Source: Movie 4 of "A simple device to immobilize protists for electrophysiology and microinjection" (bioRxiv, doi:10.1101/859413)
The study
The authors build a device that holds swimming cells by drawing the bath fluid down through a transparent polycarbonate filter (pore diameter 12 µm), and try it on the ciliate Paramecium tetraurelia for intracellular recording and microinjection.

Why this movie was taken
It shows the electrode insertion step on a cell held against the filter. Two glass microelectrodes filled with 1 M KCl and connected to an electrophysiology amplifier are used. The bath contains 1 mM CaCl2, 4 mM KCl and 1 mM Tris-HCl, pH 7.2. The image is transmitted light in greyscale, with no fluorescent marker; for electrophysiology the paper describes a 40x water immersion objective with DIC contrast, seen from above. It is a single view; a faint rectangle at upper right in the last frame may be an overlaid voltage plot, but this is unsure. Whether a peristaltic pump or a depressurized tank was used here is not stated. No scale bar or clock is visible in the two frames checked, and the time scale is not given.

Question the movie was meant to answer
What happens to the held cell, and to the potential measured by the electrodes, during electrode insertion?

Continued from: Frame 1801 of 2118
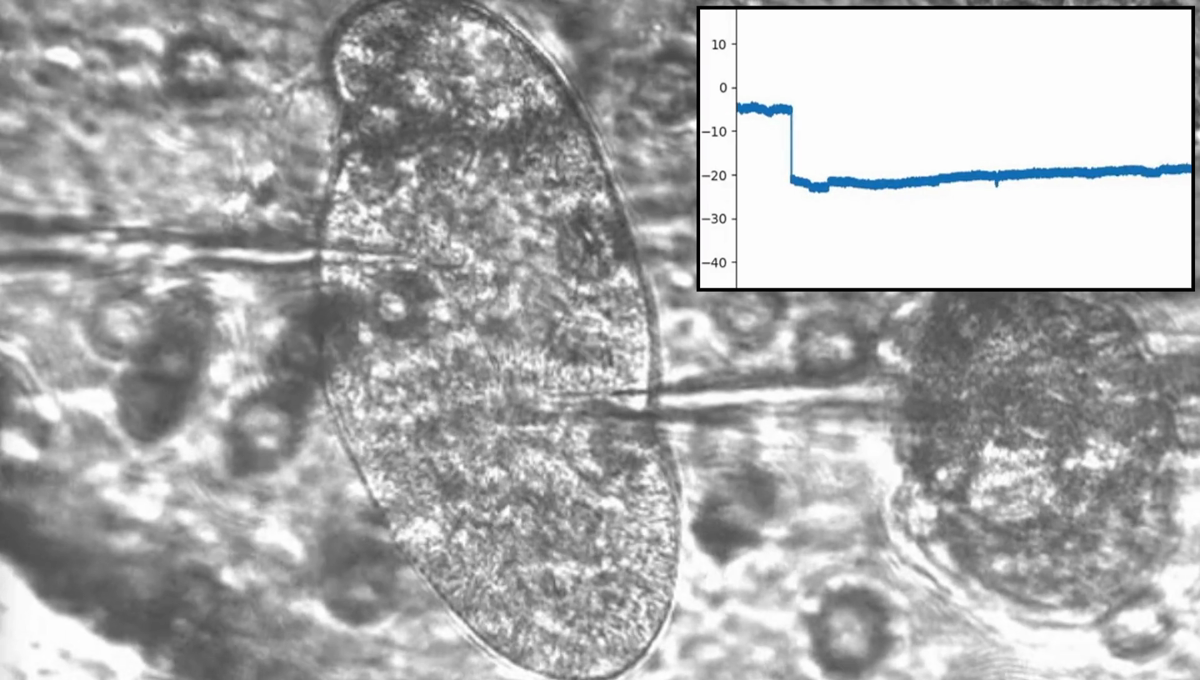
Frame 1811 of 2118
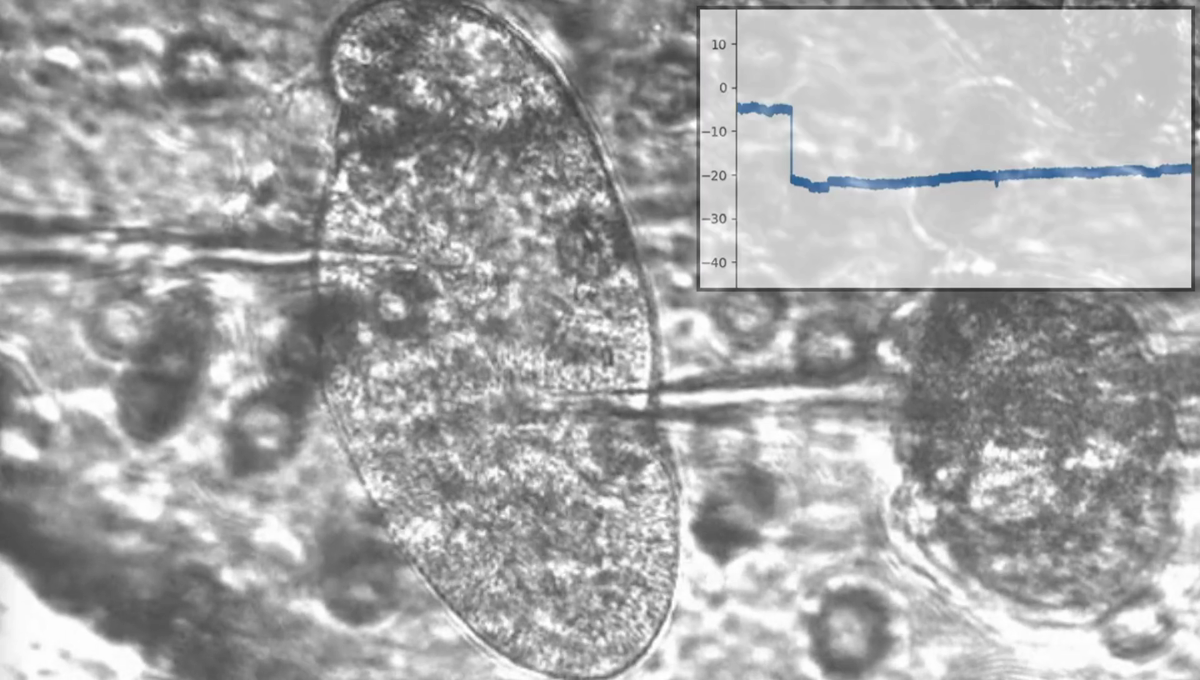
The impaled *Paramecium* did not visibly change over these ten frames. Both electrodes stay in place, the pellicle keeps its shape at each puncture without bleb or leakage, and the round bodies near the tips hold their positions. This shows that the wounds remain mechanically stable over a short interval.

The voltage plot becomes transparent, and its trace has not advanced, with the step and the small negative transient staying where they were. Since the plot is refreshed only every dozen or so frames, this may be no more than the pause between updates. The last displayed level, about −18 mV, is therefore the end of the shown record and not fresh evidence that the potential is holding. The cell probably remains negative inside, but any further drift or spike would now go unseen.

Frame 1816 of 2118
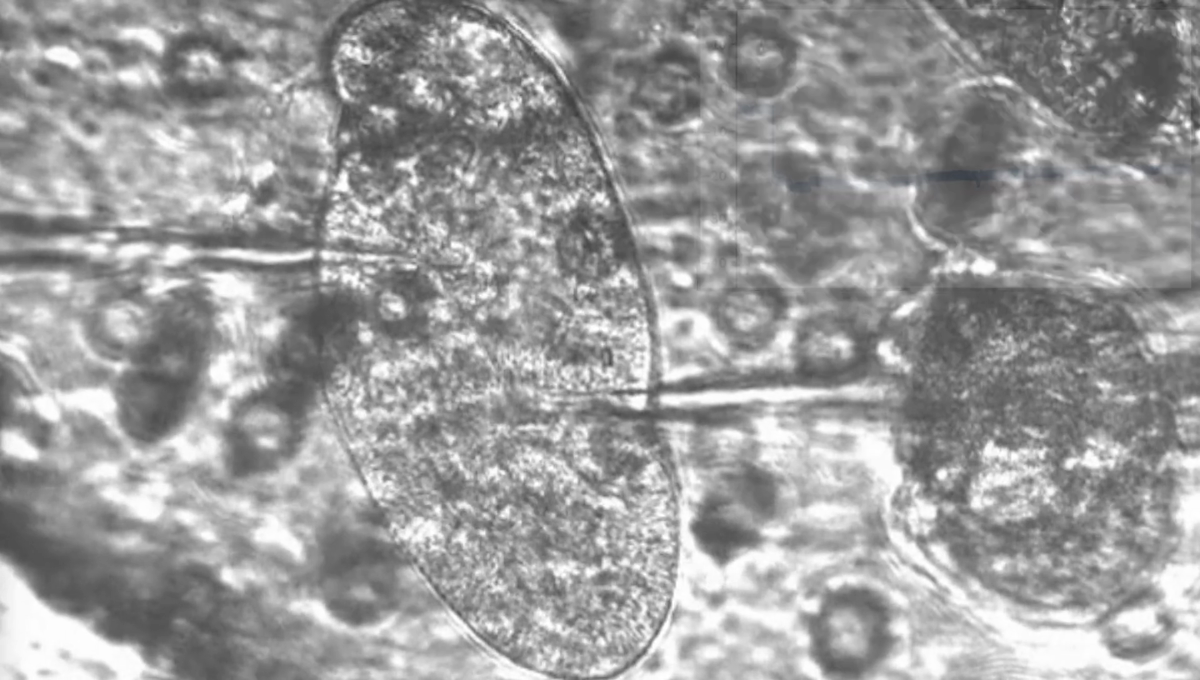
The impaled *Paramecium* shows no visible response over these five frames. Both electrodes remain in its cytoplasm, and the pellicle closes around each shaft without a new dent, bleb or leak. The vacuole-like bodies near the tips keep their places. Fine texture in the cell still changes beneath the fading plot, so the picture is not frozen, but five frames add little evidence that the wounds are stable.

The voltage record is now almost gone, leaving about −18 mV as the last known potential; any later drift or spike would be hidden. What the plot had covered is exposed again: part of another granular cell with a smooth edge, one of those seen at the start and still in the same place relative to the filter pores. The filter flow has therefore kept more than one cell in place through the whole procedure, although whether that neighbour moved and returned while covered cannot be known.

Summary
*Paramecium* keeps its interior electrically negative behind its membrane and pellicle, so an electrode senses that potential only once its tip is truly inside. The cell stayed pinned on the filter and unpierced until about frame 217, reading 0 mV. The first electrode then entered one flank (frames 217–233), the body broadened by roughly a tenth near the puncture, and the potential fell to about −19 mV, settled near −15 and crept to −13. Near frame 559 the display switched to the second electrode, near −1 mV. It touched the opposite flank near frame 897 (−3 mV), let go by 970, pressed again at 1020 (−6.5 mV), and appeared to enter at 1121–1125, yet then read only −3 to −5 mV. A deep push at 1485–1489 displaced the body, and within about five frames the reading dropped to −21 mV, then drifted to about −18 before the plot faded. A contractile vacuole in the clear end filled slowly and discharged at frames 873–893. Vacuoles and granules otherwise hardly moved except when an electrode was advanced, so no streaming was evident. The cell ended about a fifth broader just behind the second electrode, without visible leakage. Only credits follow frame 1817.

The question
The movie answers partly. The held cell tolerates two impalements: it flattens, eases back and shifts, but remains on the filter with an intact outline (frames 225, 1125, 1489, 1817). Each electrode reports a negative step, to about −19 mV for the first and −21 mV for the second. These lie within the spread reported in the same bath composition, −24.5 ± 10.6 mV [PMC9946239]. The second electrode shows that a tip visibly inside the outline need not record the full potential (frame 1486). The true resting potential stays unsettled, because the two electrodes are never displayed together, and leak or electrode offset could alter either level. The cell sways slightly about every 43 frames to the end, as it does in the paper's voltage-recording movie only while the peristaltic pump runs, so pulsing flow probably holds it throughout. Ciliary responses cannot be resolved, and without a time scale neither the speed of the steps nor long-term survival can be judged.

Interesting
1. The round vacuole in the clear end was already outlined at frame 1, enlarged until about frame 850, and collapsed within some twenty frames at 873–893. Confidence that this is a contractile vacuole is high. A body against the opposite flank shrank similarly at about 301–329, and a round body lay at that site again by 1301–1441; it may be the second contractile vacuole, with moderate to low confidence. The vacuole in the clear end had not clearly refilled by the end, which may reflect a long cycle or a wound effect. The final broadening arose mostly in steps as an electrode moved, so it is probably flattening more than water gain. Test: timed focal stacks at several bath osmolarities, with and without impalement.

2. The second tip read weakly until the deep push. A film of membrane probably stretched over the glass and gave way during the push, since the step came within a few frames of it. Confidence is moderate. Test: label the membrane and monitor tip resistance during advance, or eject dye from the tip.

3. No calcium spike appeared on the displayed traces despite strong mechanical stimulation. Mid-body contact may have evoked little net depolarization, or leak may have reduced excitability. Confidence is low, since much of the approach was recorded outside the membrane. Test: record through one electrode while touching the anterior or posterior and injecting current through the other, and image the cilia.

4. The cytoplasm shifted by well under one percent of the cell's width over more than a hundred frames before impalement. The hold may arrest cyclosis, as flattening does in *P. bursaria*, where the contractile vacuole keeps working [PMC2131778]. Confidence is low without a time scale. Test: image the same cell with the pump on and off.

